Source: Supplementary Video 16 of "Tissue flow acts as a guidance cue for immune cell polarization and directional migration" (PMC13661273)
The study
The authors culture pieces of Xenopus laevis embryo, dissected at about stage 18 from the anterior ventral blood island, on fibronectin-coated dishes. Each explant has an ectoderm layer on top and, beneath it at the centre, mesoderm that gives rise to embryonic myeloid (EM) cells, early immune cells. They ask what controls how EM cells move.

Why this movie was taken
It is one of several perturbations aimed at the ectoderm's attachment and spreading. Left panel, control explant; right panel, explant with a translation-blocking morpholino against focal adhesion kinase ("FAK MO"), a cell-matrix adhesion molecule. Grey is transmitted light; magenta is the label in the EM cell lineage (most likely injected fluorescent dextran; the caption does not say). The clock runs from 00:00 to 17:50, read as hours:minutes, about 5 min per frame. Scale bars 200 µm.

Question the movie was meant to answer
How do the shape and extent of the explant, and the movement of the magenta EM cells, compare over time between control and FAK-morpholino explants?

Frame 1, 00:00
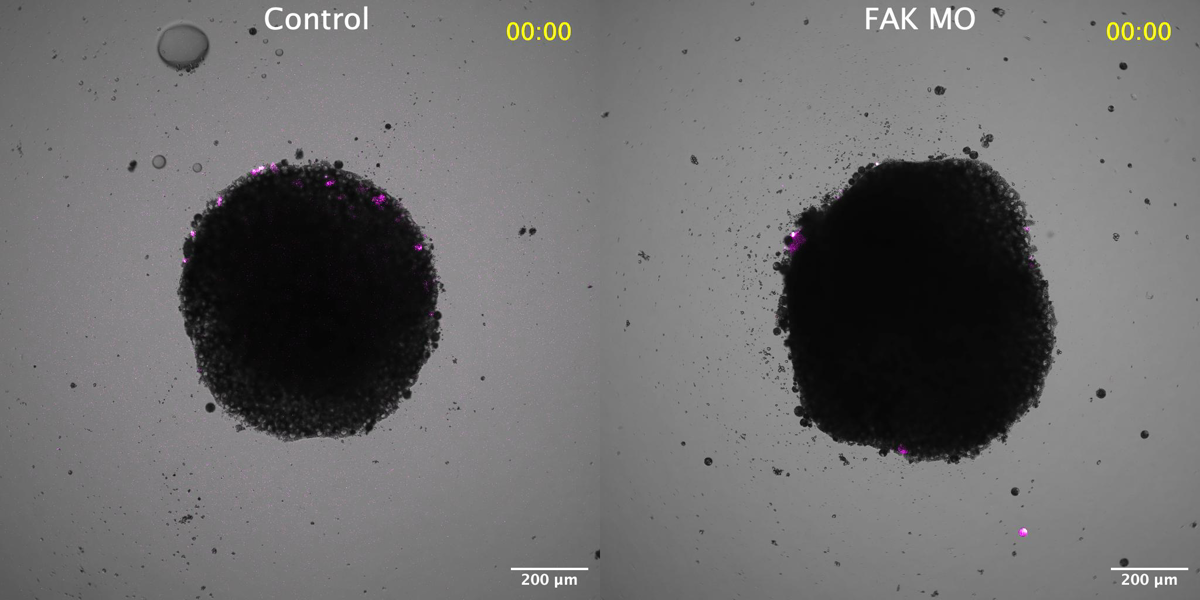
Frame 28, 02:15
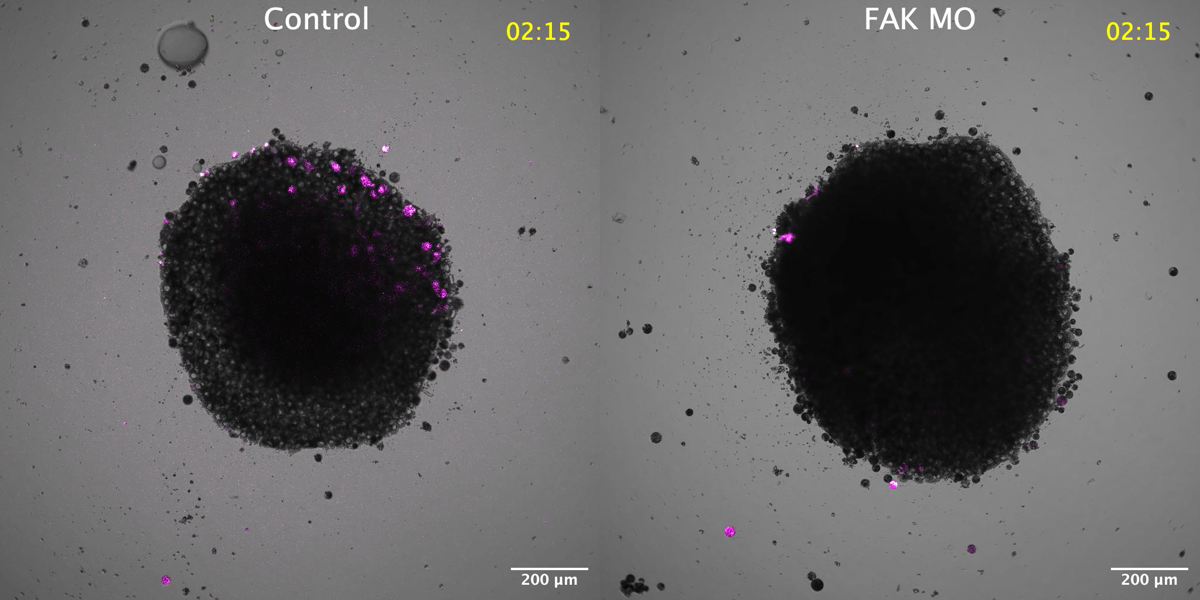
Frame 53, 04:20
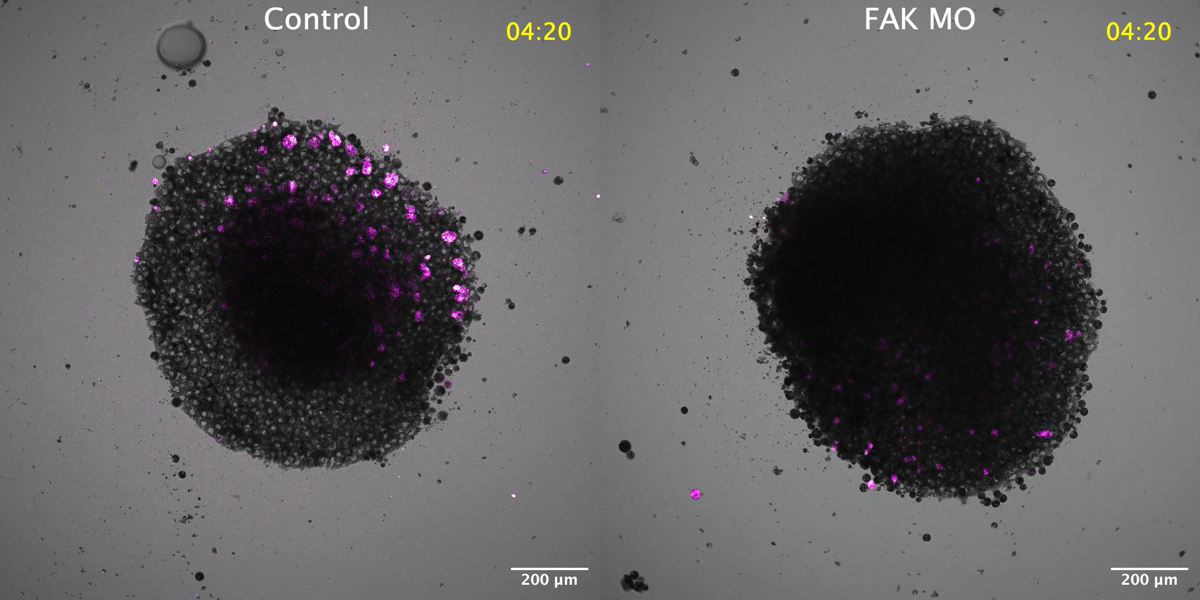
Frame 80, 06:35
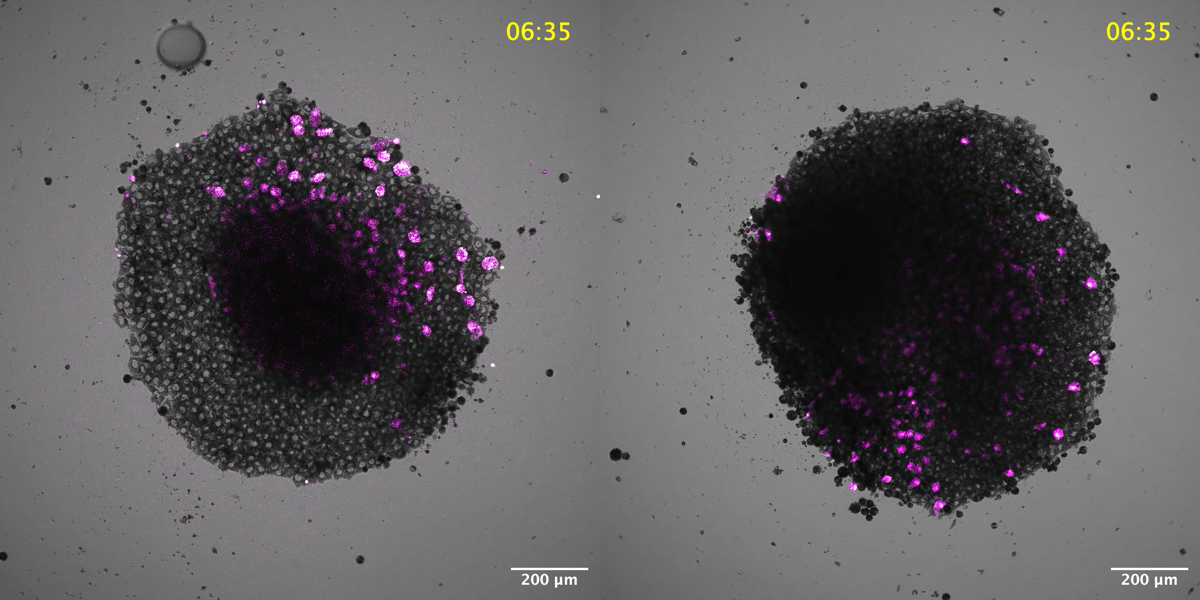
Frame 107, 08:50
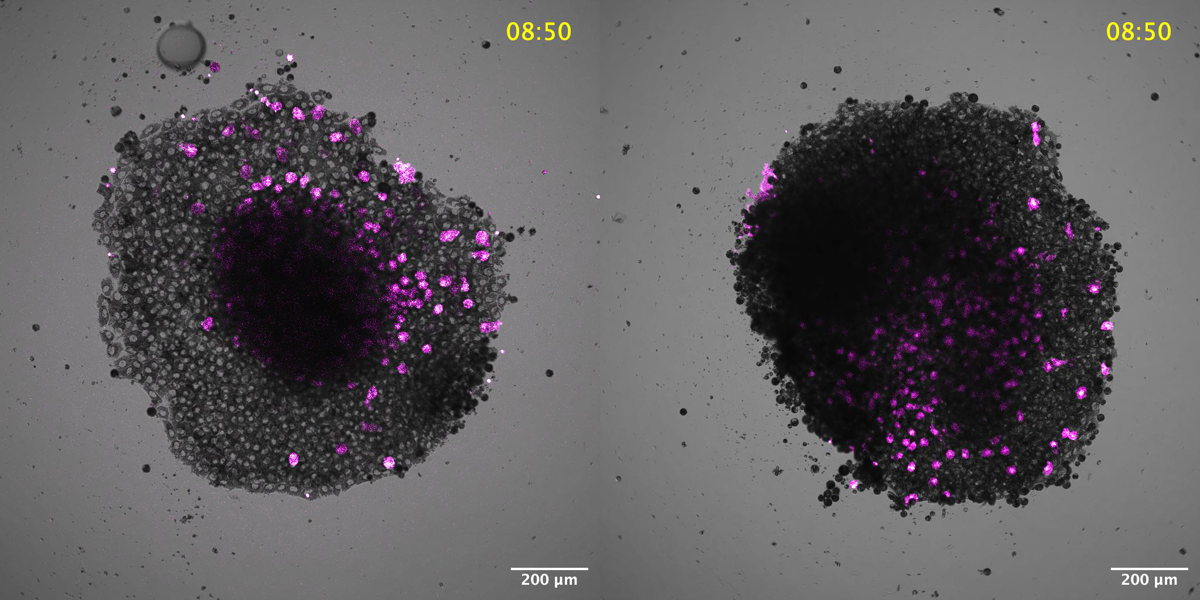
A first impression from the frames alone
EM cells already at the edge stay there for about 13 h, and exits start late: open fibronectin alone does not trigger departure. Seen: a labelled cluster sits on the margin from 00:00 with bare dish beside it. It dims and reappears, and by about 07:35-09:10 it looks spread or net-like, so at least some of it seems alive and attached. Labelled cells are still there at 13:20. Clear departures onto bare dish come only from about 13:45. The radial bias in elongated EM cells also becomes detectable around 13:20 in both explants, although their ectoderm behaves differently. Inference: EM cells may gain the ability to leave on a developmental or conditioning timer largely independent of ectodermal spreading. This competes with the explanation that exits occur because the stalled edge is close. Different cells could have replaced the original ones, and early cluster cells could be damaged.

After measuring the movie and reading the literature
Edge immune cells wait hours before leaving explant
In one frog embryo explant with focal adhesion kinase knocked down, labelled immune-lineage cells at the tissue edge beside bare coated dish almost never crawled off for about 13 hours and then left in rising numbers; whether cell age causes this was not tested.

What is missing comes first: no movie here tests why cells leave late. Matched-size explants, replicates and cell identity are all lacking.

The wait itself is real in the FAK-morpholino explant, but not as one cluster. Two neighbouring patches were joined by the first reader. The bright one at 00:00 dwindles, partly returns and is almost gone by 09:40; the second spreads from about 06:00, sends thin protrusions over the dish for hours and loses its first cell between 12:45 and 13:45. Around the whole margin, 27 of 28 exit tracks came after 12 h. The remaining one is a round cell shed with debris. Labelled rim cells were present throughout, and only 6 of 28 exits fell in the first half of rim exposure (p=0.0016, descriptive). In this explant, then, being beside coated dish was not sufficient for departure. Its control had only 7 tracks and no significant rise. Radial alignment strengthened clearly in control and weakly in FAK-MO, and hourly displacement showed no switch.

A developmental maturation of the cells is plausible. In Video 1 the third exit follows stage order in three of three explants: 10.8 h at stage 21, 12.2 h at stage 19, 19.6 h at stage 14-15. The youngest has a marginal patch that spreads onto the dish and pulls back without scattering. The exit rate per rim cell rises under all three counting rules in 4 of 9 panels.

Several results go the other way. Five of 9 panels lack a robust rise. Each stage has one explant, and size is confounded with stage. Third exits in other explants range from 13.5 h (FAK-MO) and 15.2 h (its control) to 17.4-18.5 h (Video 17), so there is no fixed clock. In Video 3 cells left soon after being detected at the rim. In Video 17 cells elongated hours before any left. A stage 21 marginal clump detached with debris at about 5 h. FAK-MO yields more exits than control, as a nearby stalled edge would predict, and its late edge decay uncovers cells. Conditioning of the dish cannot be excluded.

The source paper already reports stage-dependent emergence from mesoderm and describes FAK-MO by persistence and speed; its figures could not be opened. Frog germ cells also lose adhesion on becoming migratory. What is left as new is a count of edge cells that wait in one explant. I put a substantial maturation component at about 45%, and separately timed emergence and departure at 20%.

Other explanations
1. Distance alone (stalled edge is close), about 20% as sole cause. For: FAK-MO has 28 exit tracks, control 7; Video 3 exits follow arrival at the rim. Against: FAK-MO rim cells for 12 h with no active exit seen; rising rate. A caveat is that the rim band is coarse, so cells may sit nearer the true edge later. Video 17 scratched also stalls but leaves late (17.4 h), though its outside fibronectin was removed.
2. Edge decay, about 15%. Late FAK-MO ectoderm sheds cells and draws back at lower left, uncovering EM cells. Exits also occur elsewhere on its rim.
3. Conditioning of dish or medium with culture time, about 15%. Not tested. Stage order in Video 1 leans against it, weakly.
4. Early rim cells belong to another or damaged C1-derived population, about 35% for patch A and compatible with the others. Patch B is protrusive but may be non-EM mesoderm. Not tested.
5. Detection artefact: about 5% for exits onto bare dish; likely for the fading of patch A.

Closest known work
Nearest: PMC13661273 (opened, passages). Same explants; emergence time depends on embryo stage. Left as new: counts of cells at the explant edge that do not cross it for hours, in one FAK-MO explant.
PMC3863412 (opened, passages): Xenopus primordial germ cells bind fibronectin and neighbours more strongly before migration (stages 17-19) than after (28-30); active migration starts near stage 24. Same kind of stage-dependent release; different cell type and assay.
PMC13607135 (opened, passages): primitive myeloid colonisation begins at stages 19-20 in vivo. No edge or exit measure.
PMC12269089, PMC3157588, PMC5695906, PMC11802916: search abstracts only, not opened; those abstracts do not mention exit timing at an explant edge.

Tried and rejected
First multi-panel extraction gave no output; rerun per movie. One cluster for 13 h rejected: two patches. The early FAK-MO exit rejected as active after viewing. Motility switch at 13 h rejected: flat hourly displacement. Shared radial-bias onset not upheld. Some early stage 21 outside tracks rejected as exits: they start far from the margin or are a clump with debris. Fragments as evidence of a wait at the edge: withdrawn, because few rim cells were detected before 6 h and early dim label there may be under threshold. Elongation as a marker of readiness to leave: withdrawn, because of Video 17. Positive control: the detector finds the obvious outpouring from fragments (199 tracks).

